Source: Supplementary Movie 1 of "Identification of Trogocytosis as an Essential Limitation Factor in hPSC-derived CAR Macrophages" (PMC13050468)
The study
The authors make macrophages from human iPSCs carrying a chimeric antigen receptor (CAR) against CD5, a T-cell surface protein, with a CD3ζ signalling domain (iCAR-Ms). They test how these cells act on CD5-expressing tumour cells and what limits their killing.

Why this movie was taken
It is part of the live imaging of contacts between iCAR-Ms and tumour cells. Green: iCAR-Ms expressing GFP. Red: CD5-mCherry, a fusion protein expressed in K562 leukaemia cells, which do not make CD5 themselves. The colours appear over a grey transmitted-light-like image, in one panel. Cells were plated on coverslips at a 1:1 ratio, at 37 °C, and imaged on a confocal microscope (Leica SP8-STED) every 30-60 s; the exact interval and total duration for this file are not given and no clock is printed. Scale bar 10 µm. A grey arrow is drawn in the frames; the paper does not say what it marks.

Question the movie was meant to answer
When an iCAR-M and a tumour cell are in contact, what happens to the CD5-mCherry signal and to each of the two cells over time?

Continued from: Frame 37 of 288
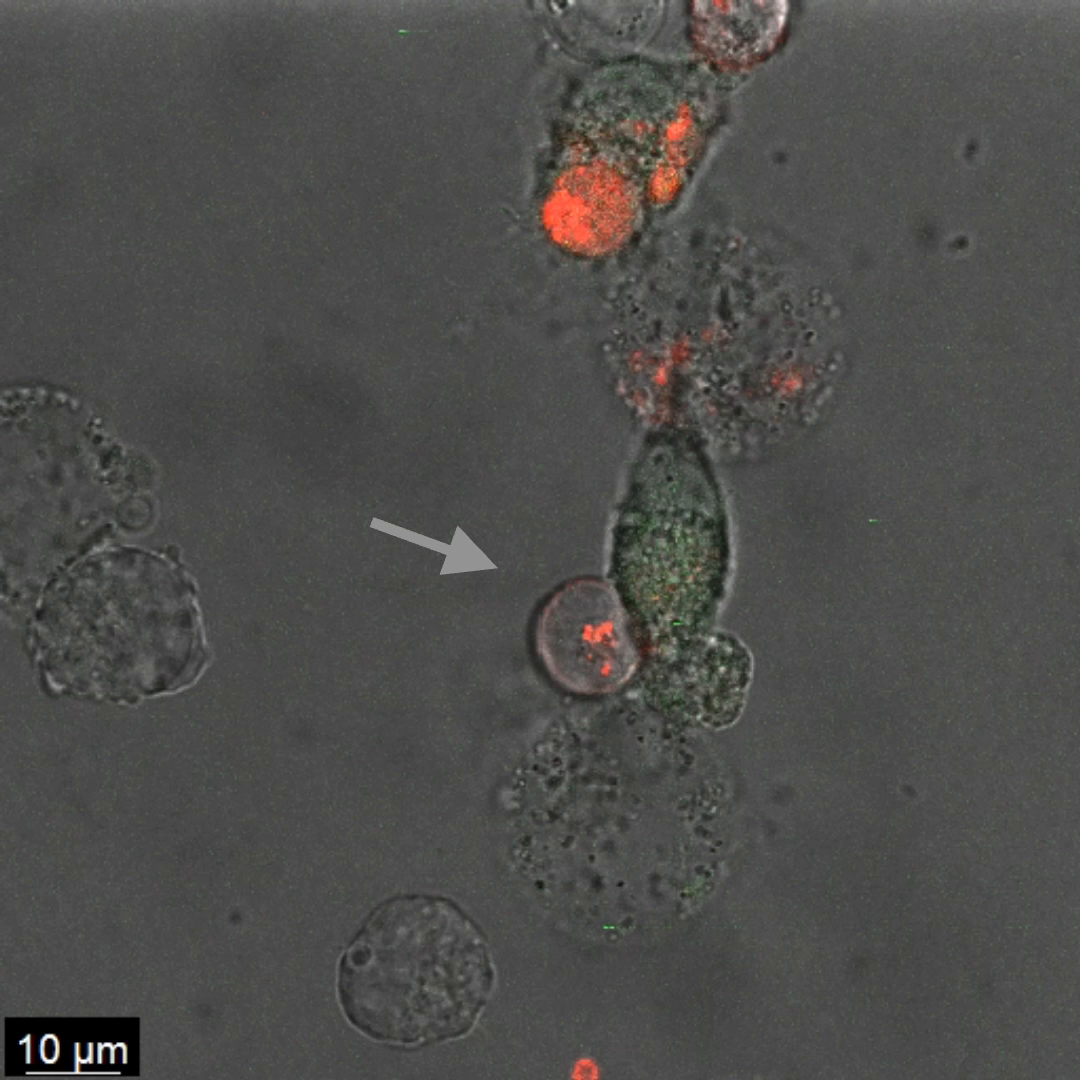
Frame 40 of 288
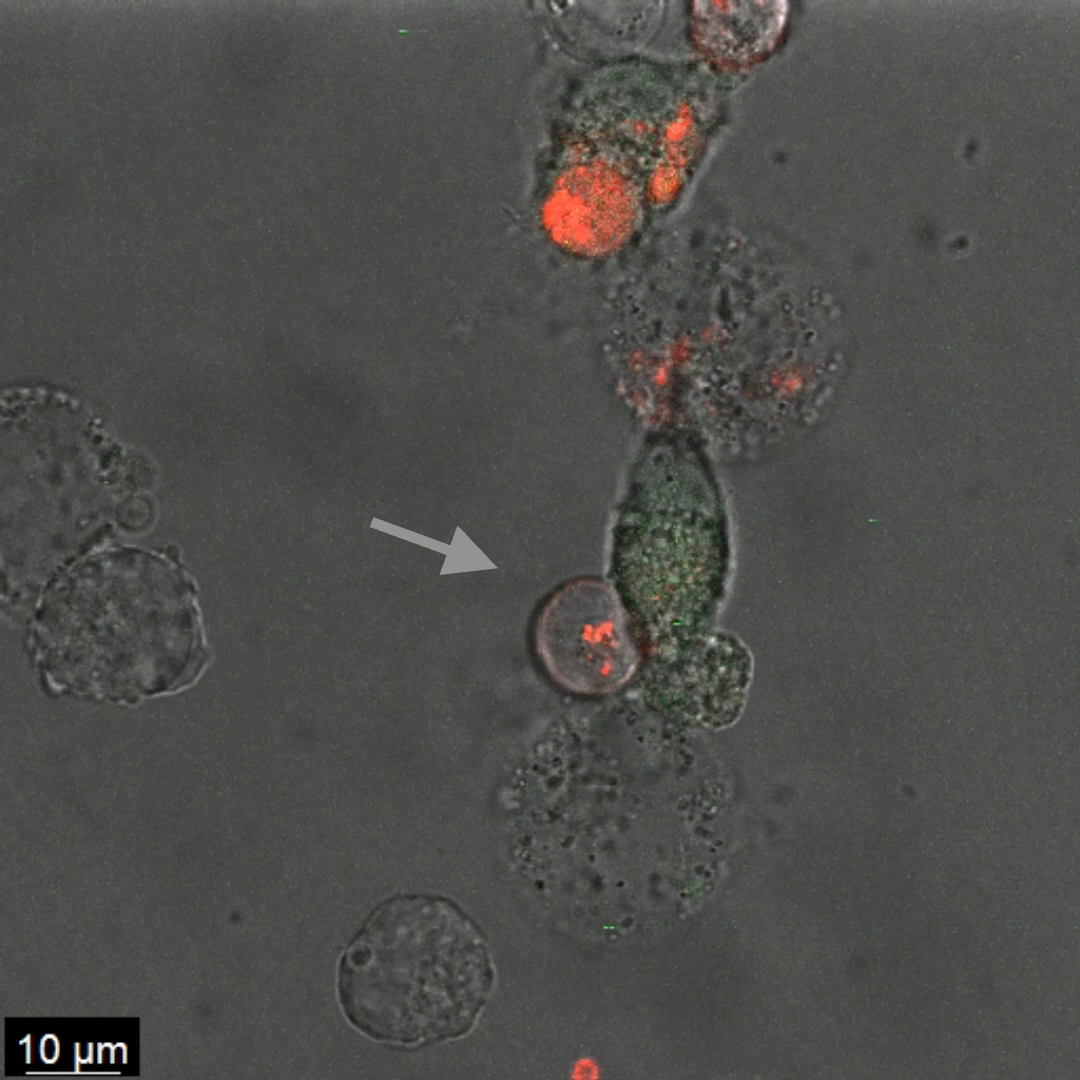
The cells show no biological change over this interval. The K562 cell keeps the same flattened face against the iCAR-M, the same diffuse CD5-mCherry focus at the junction and the same internal clumps. The flat neighbour's vesicles and the prey-laden macrophage's mCherry bodies also hold their exact positions, so this is most likely the fourth acquired image being repeated. The stillness therefore does not show that the broader contact has stabilised, or that uptake has paused.

The contact has carried CD5-mCherry in all four independent views: as scattered puncta in the first and as a focus in the next three. They support continued adhesion, probably through CAR-bound CD5, while the target shifts along the macrophage. The broader contact itself has been seen only once. The next real image should help show whether the macrophage spreads further around the target, as in engulfment, or whether mCherry passes into it while the target stays whole, as in trogocytosis.

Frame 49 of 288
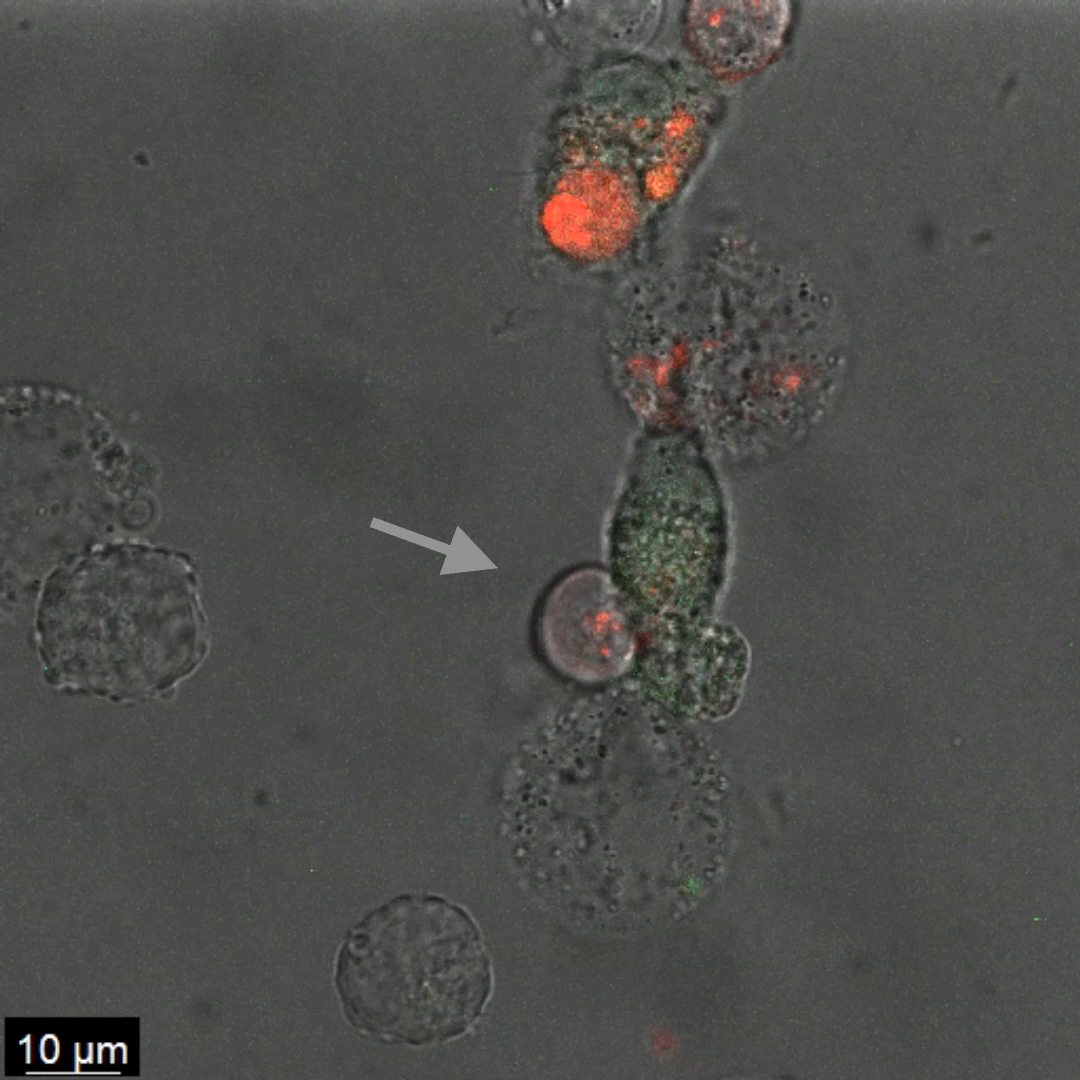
The iCAR-M appears to be reeling in its tethered K562 cell. In this fifth independent view, the target, the CD5-mCherry focus and the smaller GFP-positive lobe have all shifted about 1 µm toward the main macrophage body, which has barely moved. This shared movement favours adhesion, and probably actomyosin shortening of the lobe, over free rolling of the target.

The focus now looks like a compact patch just beyond the target's contact edge, on the macrophage side. It could be a pulled-out membrane pinch or a fragment being nibbled away, and one plane cannot show whether it is still connected. The target's rim and internal mCherry clumps are fainter while its edge is darker, so it has probably tilted or risen out of focus rather than lost antigen.

The macrophage's own specks show no clear gain. The target remains whole, with no enclosing cup, so trogocytosis is now slightly more plausible but unproven.

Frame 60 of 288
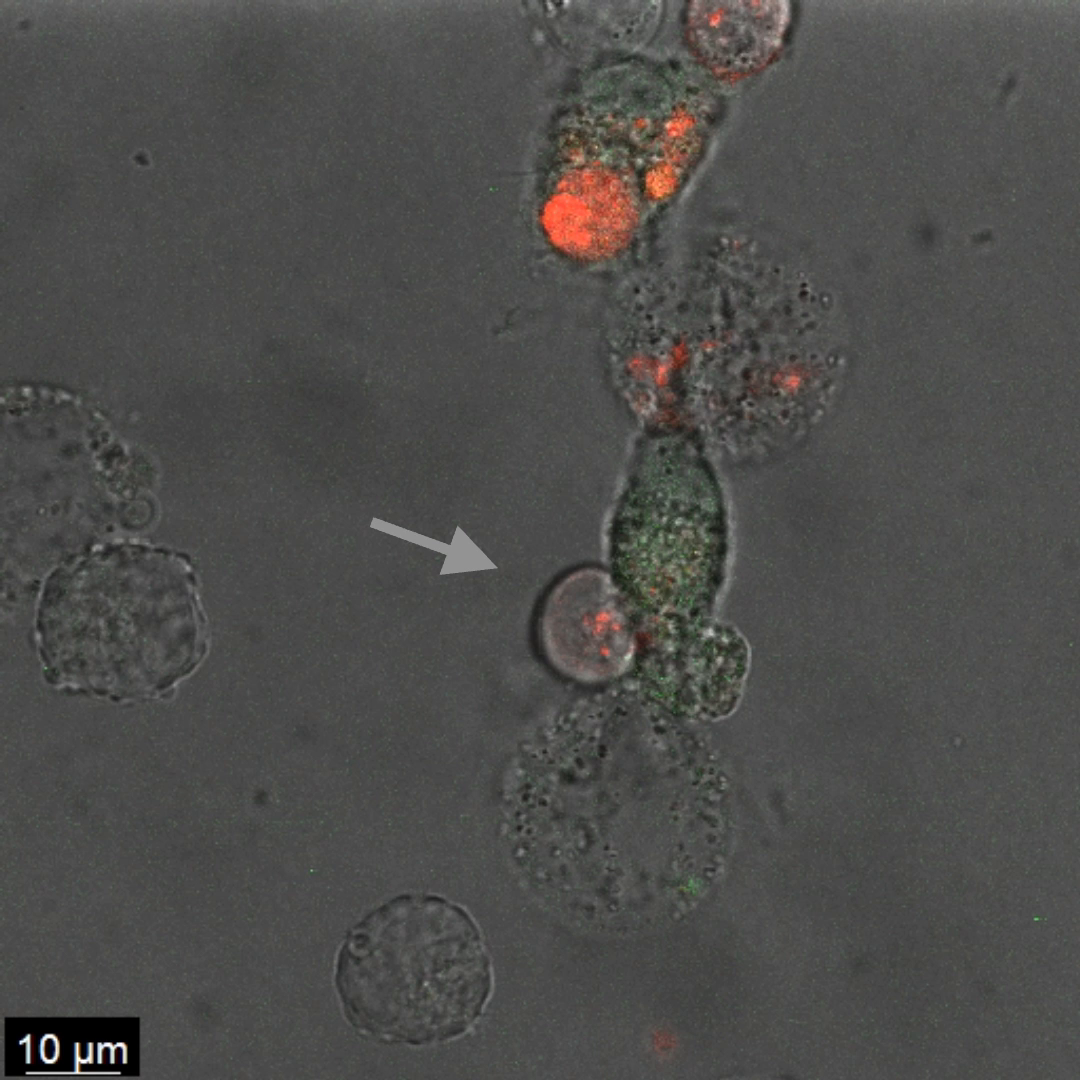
The cells show no biological change over this interval. The K562 cell stays whole and pressed against the iCAR-M, and its compact CD5-mCherry patch still sits just on the macrophage side of the contact. The flat neighbour's vesicles and the prey-laden macrophage's mCherry bodies also hold their exact positions, so this is most likely the fifth acquired image being repeated. The stillness therefore cannot show that the lobe has stopped pulling, or that the patch is stably lodged in the macrophage.

Five independent views, counting the scattered puncta in the first image, now support a CD5-rich adhesion at the junction, but only the latest shows a compact patch clearly beyond the target's visible edge. If the patch next travels with the iCAR-M while the target moves separately, that would favour a nibbled fragment. If it slides back with the target, a tethered membrane pinch would be more likely.

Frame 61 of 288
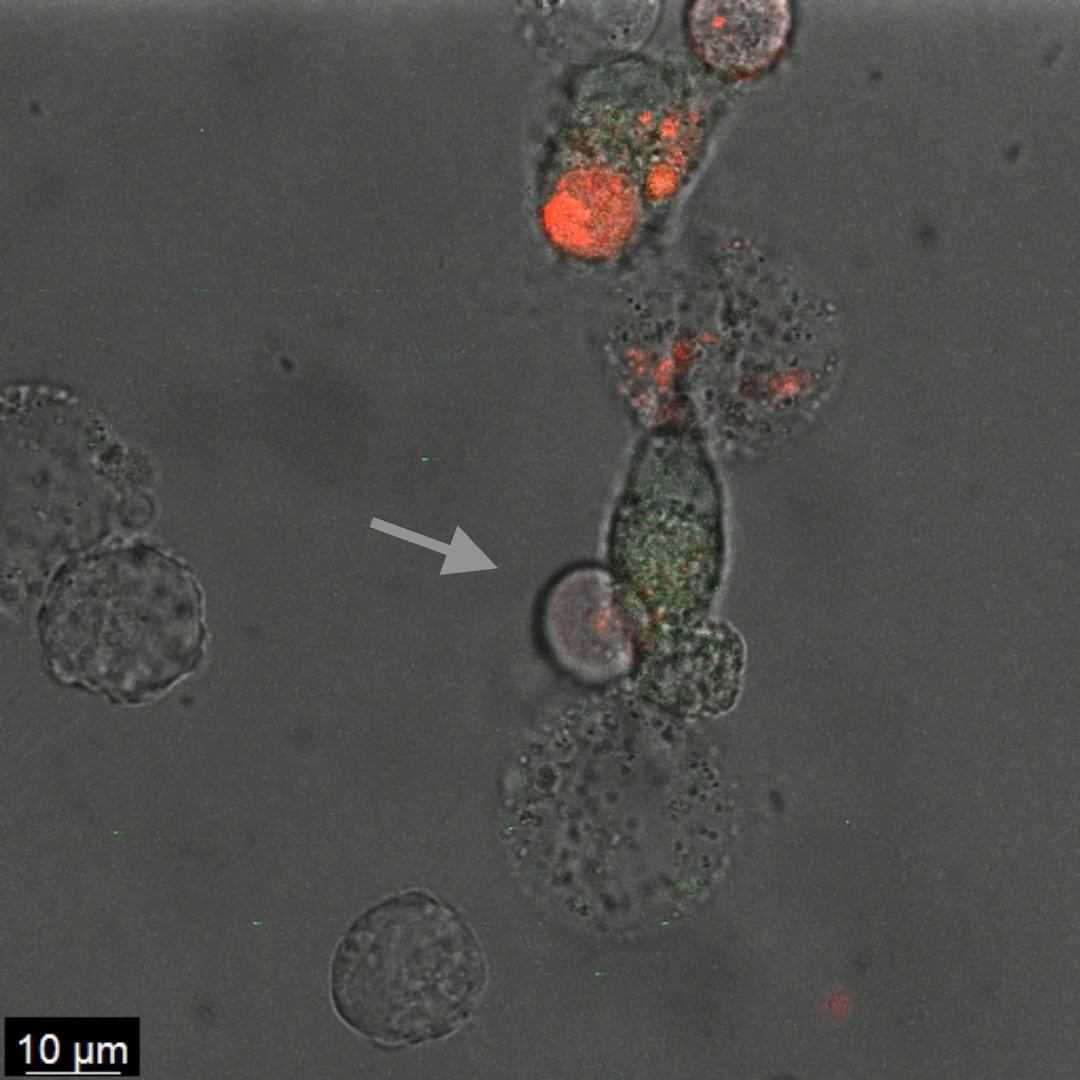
The iCAR-M and its K562 target now overlap more at their contact. In this sixth independent view, a rounded, translucent bulge lies across the target's macrophage-facing side. It could be a macrophage lobe spreading over the target, as CAR-driven actin protrusion would produce, or target membrane drawn toward the macrophage. Overlap in depth is also possible, and no cup encloses the cell.

The CD5-mCherry patch stays on the macrophage side but is more diffuse, with faint specks near the macrophage's lower end. Because target and patch shifted only slightly together, the nibbled-fragment and tethered-pinch explanations remain unresolved. The target's internal clumps are dimmer while its dark edge is thicker, so a focus change could explain the fading.

The macrophage's granules lie in its target-facing half, below a smoother zone that is probably its nucleus. Further up the chain, smaller mCherry bodies have rearranged around the largely unchanged prey body, consistent with phagosome movement in a live macrophage.

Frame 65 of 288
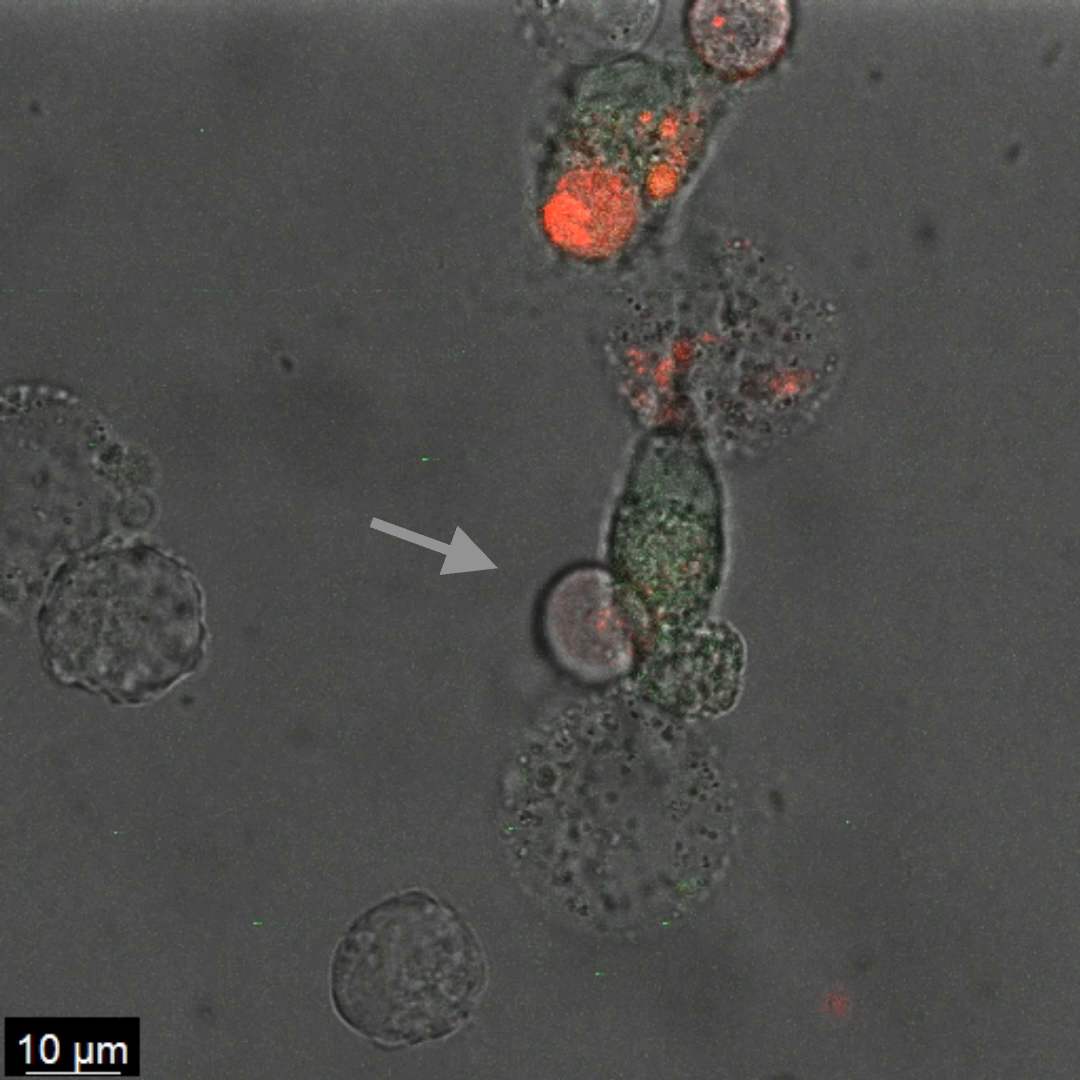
The cells show no biological change over this interval. The iCAR-M and its K562 target keep the same overlapping contact, with the translucent bulge, the diffuse CD5-mCherry patch and the faint specks at the macrophage's lower end all in place. The flat neighbour's vesicles and the mCherry bodies in the prey-laden macrophage also hold their exact positions, so this is most likely the sixth acquired image being repeated. The stillness does not show that the bulge has stopped advancing or that mCherry transfer has paused.

The bulge therefore still rests on a single view. If it is a macrophage lobe driven by CAR signalling, it should next extend further around the target. If it is target membrane being drawn off, it should narrow or separate along with the CD5-mCherry patch. A simple overlap in depth should shift as the cells tilt or the focus changes.

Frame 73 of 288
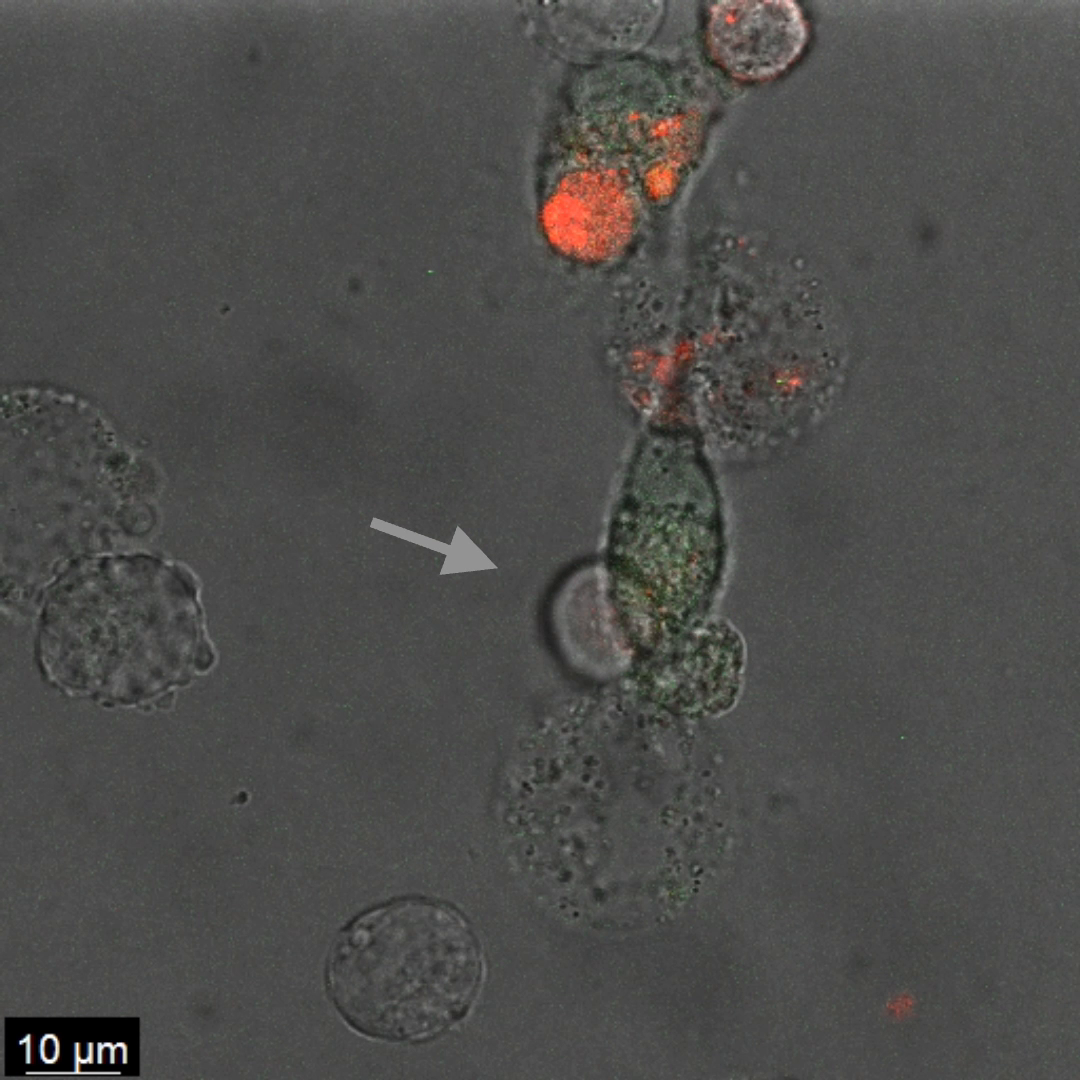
The iCAR-M and its K562 target now overlap further, consistent with the macrophage drawing the target beneath, over or into itself. In this seventh independent view, the target has moved about 1 µm toward a nearly stationary macrophage, leaving mainly its outer part clear. The translucent bulge has given way to a longer curved boundary within the granular macrophage area, probably the target's hidden edge. This favours overlap, possibly early engulfment, over a pinched-off piece of target membrane. No cup closes around the exposed side.

The CD5-mCherry patch is no longer distinct, and the target's internal clumps have almost vanished, though its darker edge again suggests a focus change. Small orange specks lie along the curved boundary; they could be transferred antigen, existing macrophage vesicles or target membrane seen through the overlap.

Nearby, a rounded, unlabelled cell has formed small surface blebs, probably from local cortical weakening or contraction, which alone does not indicate death.

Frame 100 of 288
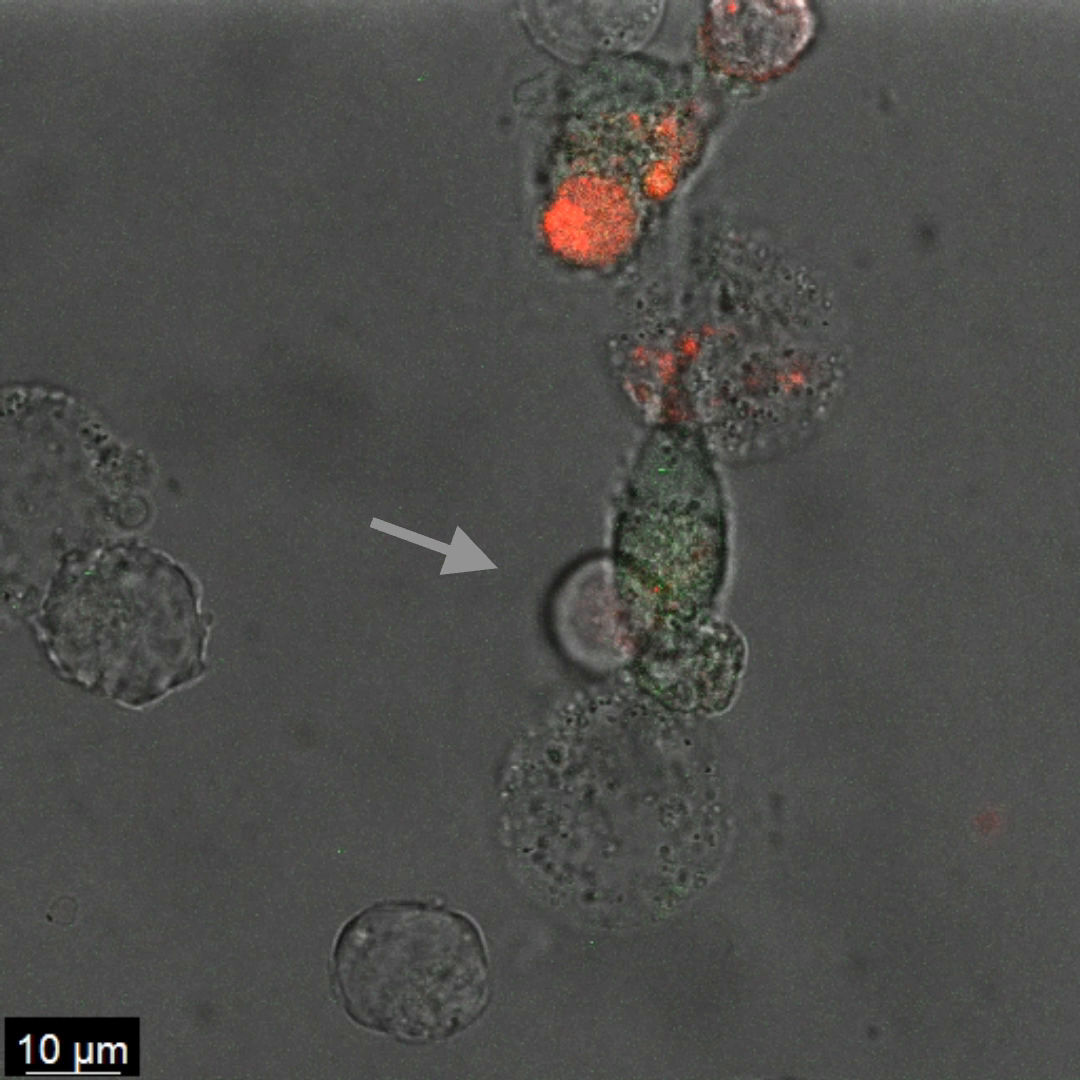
The iCAR-M holds its K562 target without drawing it in further, so engulfment has at least paused. Over two more independent views, both cells shift by less than 1 µm, roughly together, and the overlap stays much the same. The target's outer part remains round, smooth and free of any closing cup. This shared movement again favours adhesion, but a CAR-driven phagocytic cup would be expected to keep advancing around the prey, so the early-engulfment reading is weaker.

Faint CD5-mCherry persists in the target beside the contact, while the macrophage's few orange specks show no clear gain, so transfer remains unproven.

The prey-laden macrophage extends a thin, clear protrusion, probably an actin ruffle or bleb, while its large mCherry body stays bright and similar in size, with no visible breakdown. In the unlabelled blebbing cell, the most prominent bleb has gone and the outline has become more angular, suggesting reversible cortical activity rather than progressive death.

